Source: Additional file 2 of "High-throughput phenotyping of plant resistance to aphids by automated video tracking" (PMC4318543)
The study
The authors set up video tracking of aphids on leaf discs, using movement of the aphid's centre point to estimate when its mouthparts penetrate the plant (a probe), as a way to compare plant lines.

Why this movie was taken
To compare software-scored with hand-scored probes. One adult wingless Myzus persicae, starved 0.5-3 h, is on a 6 mm Arabidopsis leaf disc (Col-0 or Van-0; which is not stated) on agar, filmed at once by a side-view stereo microscope camera (20-40x; manual scoring in The Observer XT from proboscis and antennae) and a top-view camera (EthoVision XT). The software scores a probe when the centre point is on the disc and not moving. It is a screen recording: a side-view video window is at upper left, and rows below are labelled side-view Observer data, top-view EthoVision data, distance moved and velocity. The rest of the layout and the colours are not confirmed. Title and credit cards open and close it. Shown at double speed; recordings lasted 55 min, but the portion shown is not stated. No scale bar is given.

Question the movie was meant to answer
How do probes scored from body movement by software compare with those scored by eye?

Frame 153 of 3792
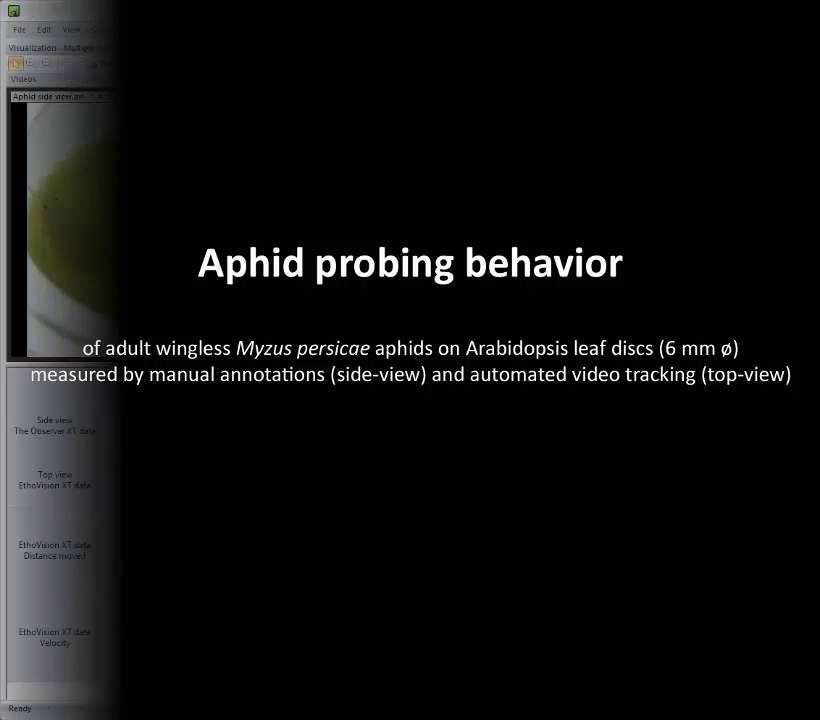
The system is a sap-feeding insect meeting a plant: a hungry adult *Myzus persicae* on a 6 mm Arabidopsis leaf disc kept moist on agar. The aphid feeds through stylets, fine needle-like mouthparts held in the proboscis. From other work, it presses the proboscis tip to the epidermis, secretes gel saliva and pushes the stylets mostly between cells, briefly puncturing some to sample their contents. Many early probes are short and stay near the epidermis; longer ones may reach phloem sieve elements, where the aphid swallows sap. Plant defences can act at each stage, so the number and length of probes can reveal resistance.

Inserted stylets tether the aphid, so a probing animal normally stands still, often with its antennae laid back. The experiment tests whether stillness alone is a good proxy. An aphid resting without penetrating could be miscounted as probing, while body movement during a probe could split or hide it.

The aphid's state cannot be read yet. The title card is giving way to the recording, and only one margin of the green disc on its pale surround is uncovered, with no identifiable aphid and no scored behaviour. Whether it is walking, resting or already probing remains open.

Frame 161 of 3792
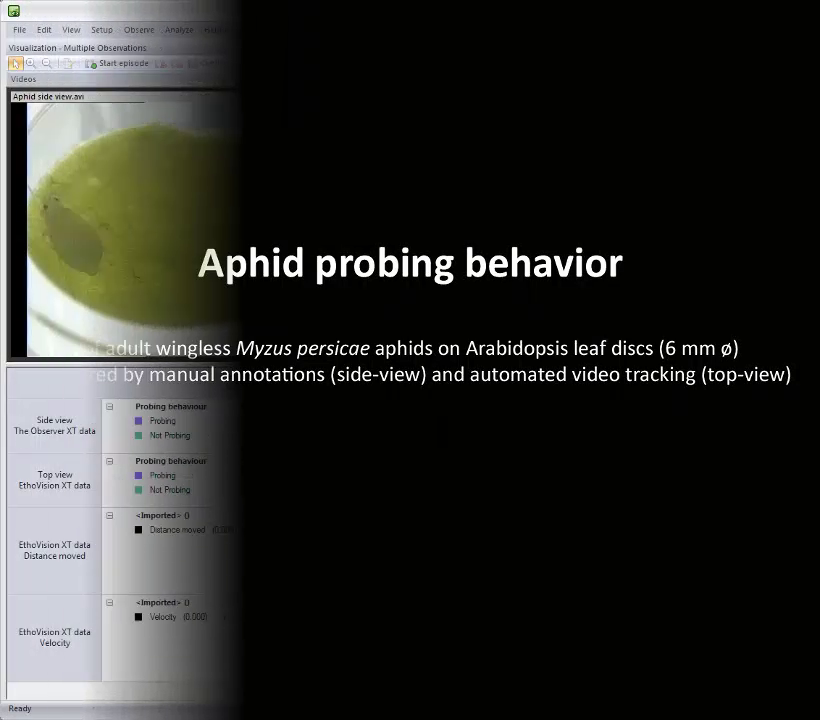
The aphid is now visible on the leaf disc, standing near its cut margin, so it already meets one of the software's two conditions for a probe: being on leaf tissue. The narrower end of its body, probably the head, points toward the margin. The small dark marks uncovered there earlier were probably part of this animal.

Its velocity reads 0.000, which would meet the second condition, but this may only be the starting value before playback, and no steps can be judged while the recording is still being uncovered. Even true stillness would not show that the stylets are in the epidermis. A hungry aphid can pause while testing the surface with its antennae and proboscis tip, and neither can be resolved clearly here. Both methods sort behaviour into probing or not probing, so any later mismatch should reveal where stillness and penetration come apart.

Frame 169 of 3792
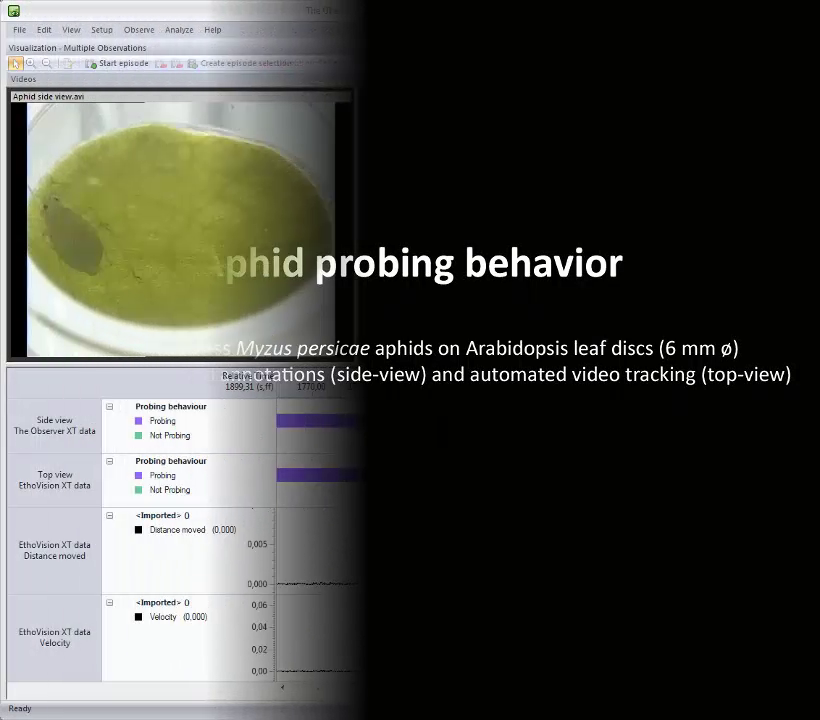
The aphid was in an established probe roughly two minutes before the clock's current 1899 s: around 1770 s the human observer and the software both score probing, while distance moved and velocity stay close to zero. Here stillness and visible mouthpart posture agree, as expected if inserted stylets were anchoring the body. The tiny ripple in distance could be slight body sway or tracking noise, and it did not break the software's probe.

The clock, if counted from the start of recording, puts the aphid about 32 minutes in, so the zero velocity is less likely to be just a starting value, as I suggested earlier, and the animal may no longer be so hungry. It keeps the same place and orientation by the disc margin, but its scored state now is still covered. Stylet depth is hidden too: a probe could be in the epidermis, mesophyll or phloem, and neither method can tell these apart directly.

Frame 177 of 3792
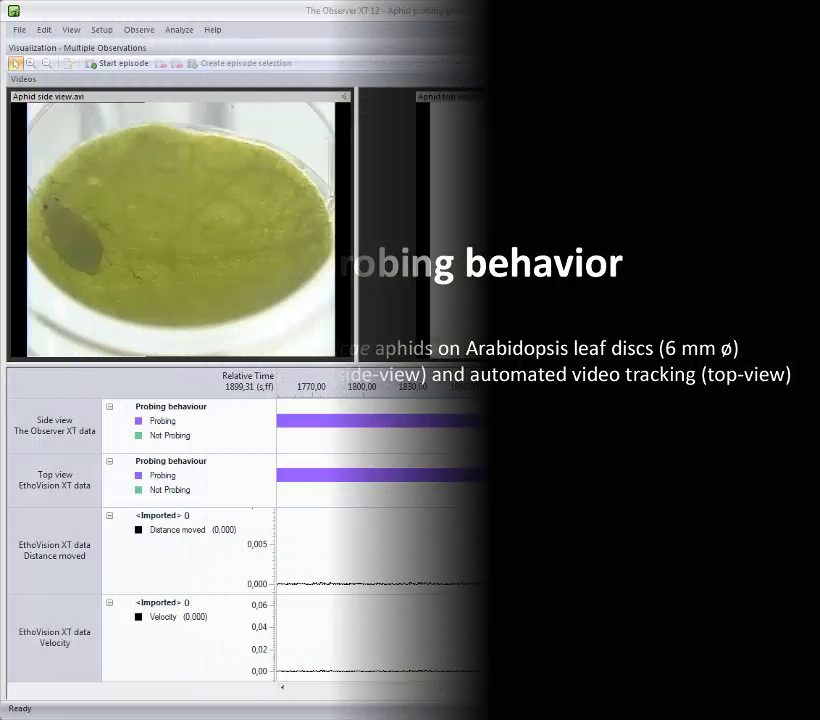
The aphid's probe now proves to be sustained. The newly uncovered record shows the human observer and the software both scoring uninterrupted probing from about 1750 s to at least 1870 s, so the stylets probably stayed in the leaf for two minutes or more. Distance moved and velocity stay near zero throughout, which fits a body tethered by its mouthparts, and the small ripple never grows into anything like a step.

In electrical recordings from other aphid studies, the shortest probes often last under a minute and stay in the epidermis. This one has probably passed that first test, with the stylets working between deeper cells. Reaching a sieve element usually takes longer, but the start of this probe is off the record, so phloem contact can be neither claimed nor excluded.

The clock is still at 1899.31 s, so the aphid's unchanged position, which I noted earlier, is no evidence of stillness. Its state at that moment remains covered.

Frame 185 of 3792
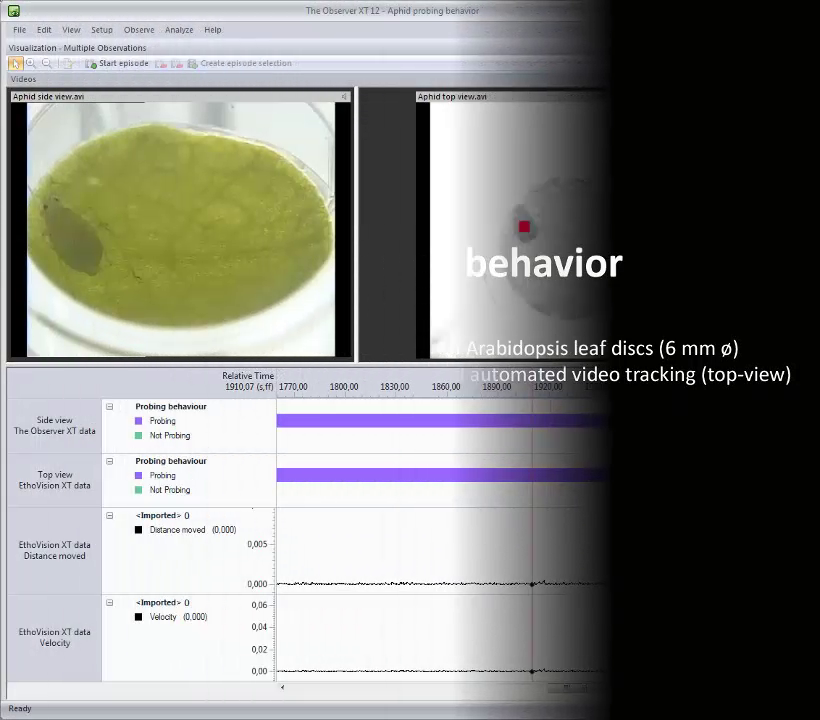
The aphid is probing at the moment shown, which settles the state left open earlier. At 1910 s both the human observer and the software score a probe, and their records run unbroken from about 1750 s to at least 1950 s, partly ahead of the current moment. The stylets have therefore probably been in the leaf for well over two minutes, still without a visible start or end.

The clock has jumped about 11 s, yet the aphid keeps its place and orientation by the margin. The top view adds its tracked centre point, on the disc near the edge, so both of the software's conditions are met.

Just after the current moment, distance moved rises slightly, with no break in either score. The body may have shifted around anchored mouthparts, though tracking noise could look the same. Stylets cannot be seen moving inside the leaf, so the centre point reports only tethering, not whether the aphid is still searching or swallowing sap.

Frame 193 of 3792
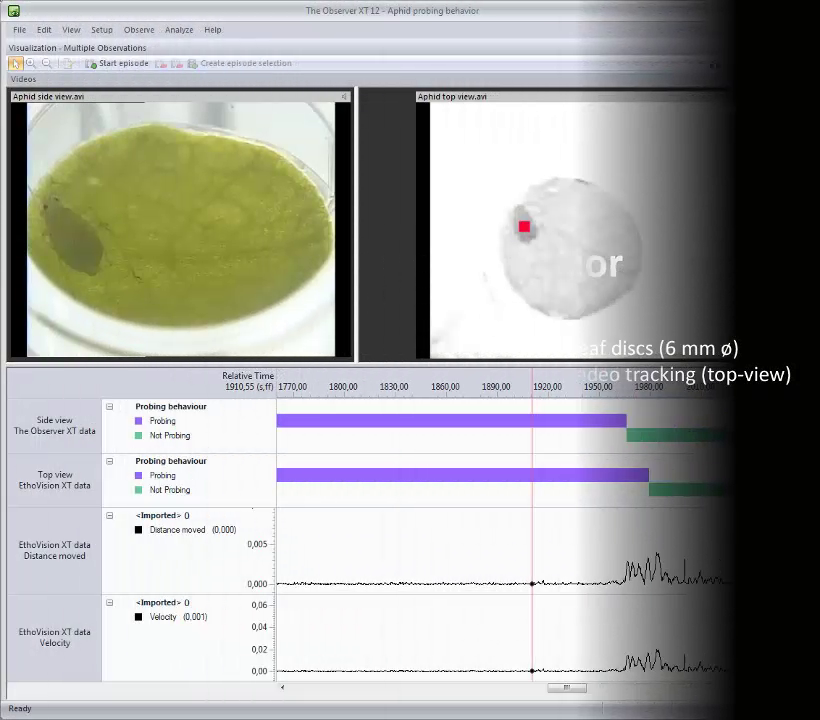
The aphid is still anchored in its probe at 1910.6 s, with velocity near zero, but the record ahead now shows how this probe ends. The human observer scores the end at about 1967 s, just as distance moved and velocity climb from baseline into a series of bursts. That timing fits a body freed by stylet withdrawal, whether it then steps or turns in place. The slight rise just after the present moment settles back without ending either score, so it was probably only sway or noise.

The software keeps scoring a probe until about 1980 s, some 13 s longer. The first bursts probably fell short of its movement criterion, so freedom from the leaf came before movement it would count, lengthening the scored probe.

Counted from the 1750 s where the record first became visible, the probe lasts at least 3.6 minutes by eye. Its start remains unseen, and why the aphid withdraws is unknown.

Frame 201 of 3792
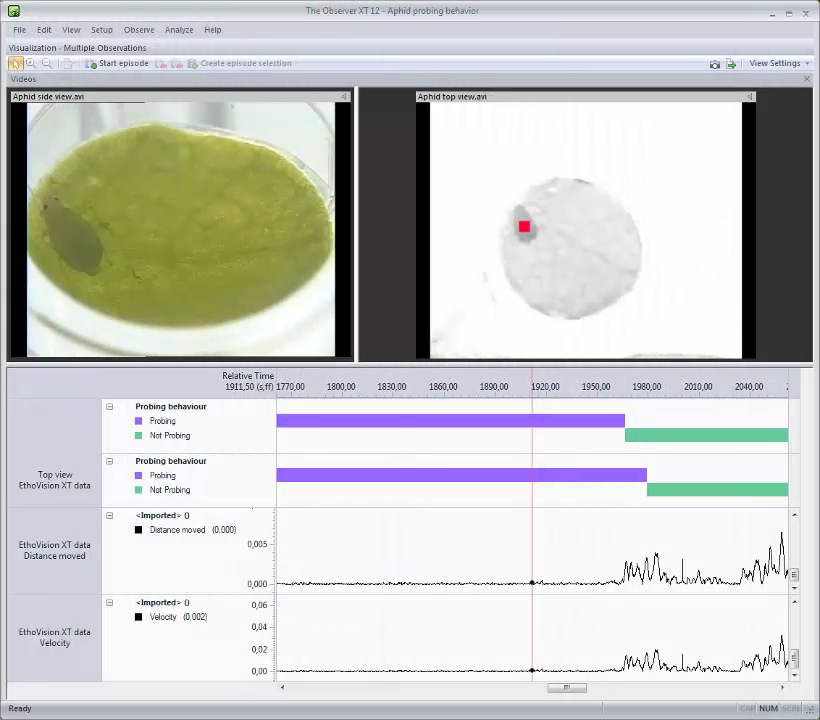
The aphid stays anchored in its probe at 1911.5 s, unmoved over this one second. The record ahead now reaches about 2063 s and shows that, once the stylets are out, it does not promptly probe again: both the human observer and the software score not probing right to the end.

Its movement comes in two bouts. The first, just after withdrawal, dwindles to baseline at about 2023-2033 s; the second then builds to faster movement. The aphid may first pull free and reorient, then walk, perhaps in search of another site, but the traces alone cannot separate steps from turning.

The lull tests the proxy I questioned at the start. For about 10 s the trace is about as flat as during the present probe, yet neither method scores probing. The software therefore probably requires a longer pause rather than slower movement, and a longer rest could still be miscounted.

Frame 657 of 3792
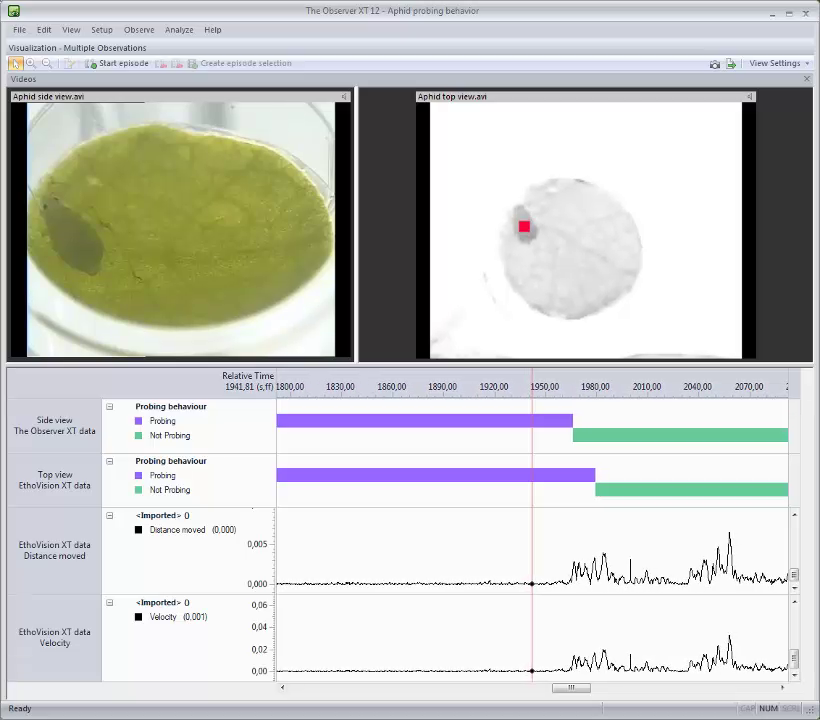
The aphid keeps its stylets in the leaf for another 30 s, and the probe both methods were scoring continues unbroken to 1941.8 s. Its body holds the same place and orientation by the disc margin, and velocity stays between 0.000 and 0.002. The slight rise I flagged near 1917 s has now played through without a visible shift of the body, so tracking noise or very small sway remains the best reading.

An outwardly still aphid need not be inactive. In electrical recordings from other aphid studies, the stylets advance, secrete saliva and puncture cells for several seconds at a time, so some of that is probably happening here unseen. Withdrawal is still about 25 s away.

The record ahead now reaches about 2093 s. The second bout peaks near 2058 s, then drops to low, irregular movement, still scored as not probing by both. The aphid probably slows without settling, perhaps testing the surface.

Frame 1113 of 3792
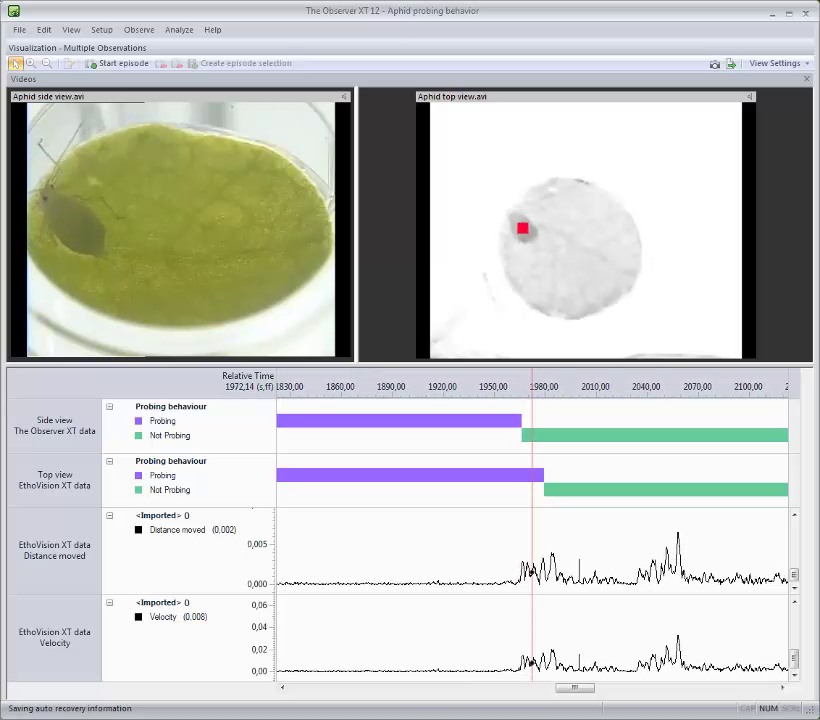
The aphid ends its probe and goes from probing posture to sensing its surroundings, and its antenna leads the change. From about 1954 s a fine appendage, probably the antenna on the leaf side, swings slowly over the leaf beside the still body. The tracked centre barely ripples, with velocity 0.000-0.002. By about 1964 s an antenna sweeps forward past the disc margin, and at about 1967 s the body moves and the human score changes. By 1972 s its antennae reach up and forward past the margin, which confirms that the narrower end is the head, and its legs are spread clear of the body.

The stylets have probably been pulled back into the proboscis, freeing the body, although the tip cannot be resolved. Antennae carry smell and touch receptors, so the aphid is probably sampling air and edge, perhaps beginning while the stylets are still being drawn out.

The body has only shifted and pivoted slightly, so this early movement is reorientation more than walking. That explains the mismatch: the centre point barely travels, and the software still scores a probe although antennal posture already shows otherwise. The first velocity peaks did not end its score, perhaps because it requires larger or longer movement.

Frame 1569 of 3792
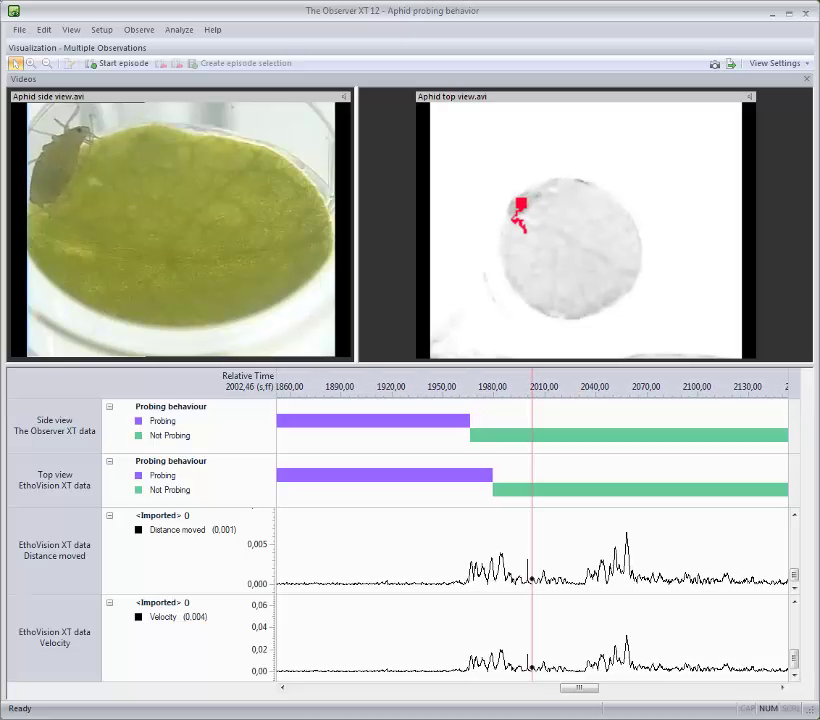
The freed aphid now walks to the disc's edge and pauses there, searching rather than probing. Between about 1977 and 1992 s it steps forward and swings its head round along the margin, its centre travelling roughly 1 mm net against the 6 mm disc. This corrects my suggestion that walking might wait for the second bout: the first includes real steps. The software ends its probe at about 1980 s, once turning becomes displacement.

From 1992 s the aphid barely advances, with its head at the margin and antennae extended beyond it. It is probably using touch and smell to assess the drop from leaf to agar. The isolated spike near 2000 s leaves no comparable shift in the body, so it may be a brief jerk or a tracking jump.

Velocity dips to 0.001 at times, as near 1997 and 2001 s, within the range seen during probing, yet both methods score not probing. A longer-pause rule could explain the software's score, but the centre point also lies very near the disc boundary, so location might contribute.

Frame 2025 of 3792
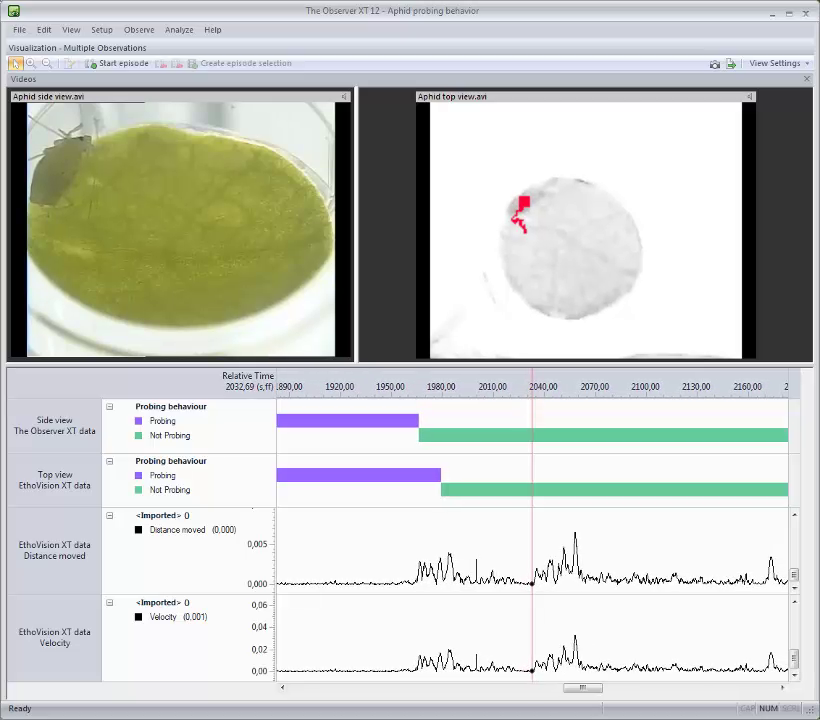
The aphid settles at the disc margin into a pose much like that of a probing animal, though neither method scores a probe. Until about 2022 s it makes small adjustments. It bends its head down toward the leaf edge, and from about 2017 s a fine appendage, probably the antenna on the leaf side, swings from the front round to lie back beside the body. From about 2023 s body, legs and antenna are almost motionless, and the centre has shifted only about 0.1-0.2 mm.

Lowered head, antenna laid back and a trace as flat as during the first probe would all fit the proboscis being pressed to the leaf, perhaps with a very brief insertion. In other studies, stillness together with antennal position is taken as the sign of a feeding aphid [PMC9784399]. The mouthpart tip cannot be resolved, so a rest without penetration remains possible, and the observer scored it as not probing. The software agrees, but about 10 s of stillness may be too short for it, and the centre point is still so close to the boundary that a pause rule and a location effect cannot be separated.

Movement resumes almost at once on the record ahead, with another burst near 2174 s. Neither method scores a new probe before about 2180 s, so the aphid goes over 3.5 minutes without one.

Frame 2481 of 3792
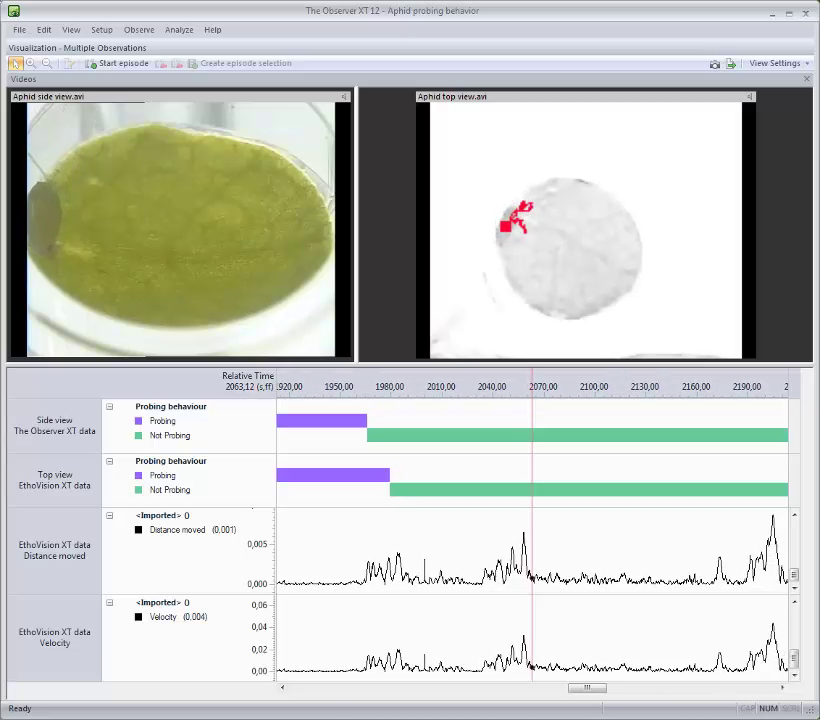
The aphid breaks its still pose, turns right round and walks back along the cut edge, still without a scored probe. At about 2034-2037 s it lifts its head and brings the antennae forward again. From about 2038 s it pivots almost in place, swinging its head through roughly 135° by 2053 s, and by about 2062 s it faces nearly the opposite way. Velocity peaks at 0.033 near 2058 s during the walk, and the centre ends about 1.4 mm from where it rested. That brings it back roughly level with its first probing site, but closer to the rim.

The aphid has probably met the boundary as an obstacle and is following it, as walking insects often do. By 2063 s it has slowed to 0.004, its body overlapping the edge and partly outside the side view. Proboscis posture is therefore hard to judge by eye, just where a centre point may cross the disc boundary.

Ahead, a stronger burst peaks near 2205 s, with no probe scored by either method before about 2210 s.

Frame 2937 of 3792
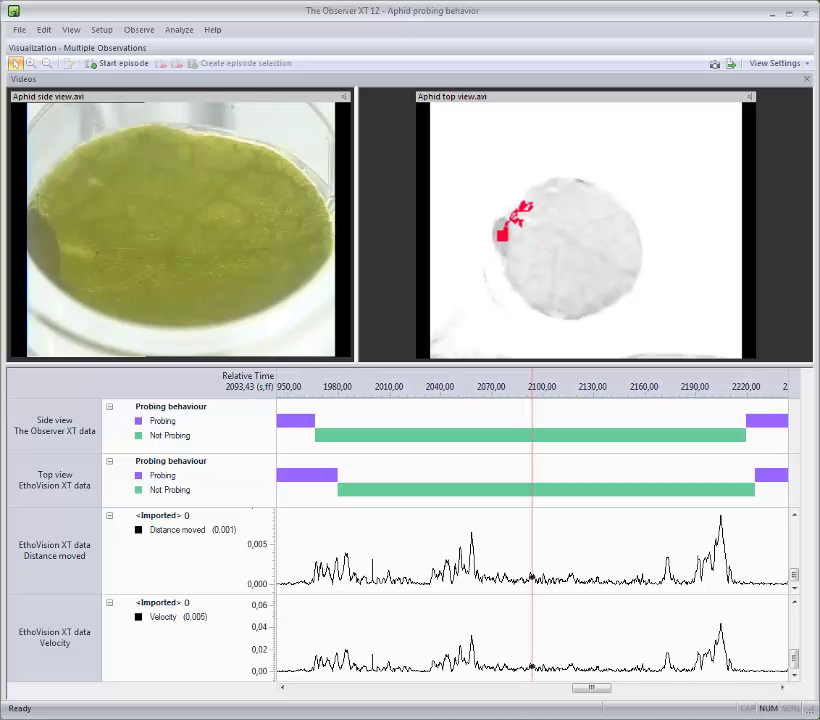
The aphid creeps along the cut edge without settling to probe. From 2063 to 2093 s its centre advances only about 0.4 mm, while velocity fluctuates between roughly 0.001 and 0.008 with no burst. This slow progress along the boundary fits the edge-following I suggested, probably with antennae and legs testing the rim. Its body straddles the margin and has slid further out of the side view, so proboscis posture cannot be checked here.

The record ahead shows the search ending. After the burst peaking near 2205 s, movement falls to baseline by about 2212 s. The human observer scores a new probe near 2220 s, and the software about 5 s later. The aphid probably stops and tests the surface before inserting its stylets. The software begins its score some 12 s after movement stops, whereas the earlier lull of about 10 s went unscored, which favours a required pause, though location could still contribute. Both methods detect the same gap, about 253 s by eye and 245 s by software, because both of its boundaries are late.

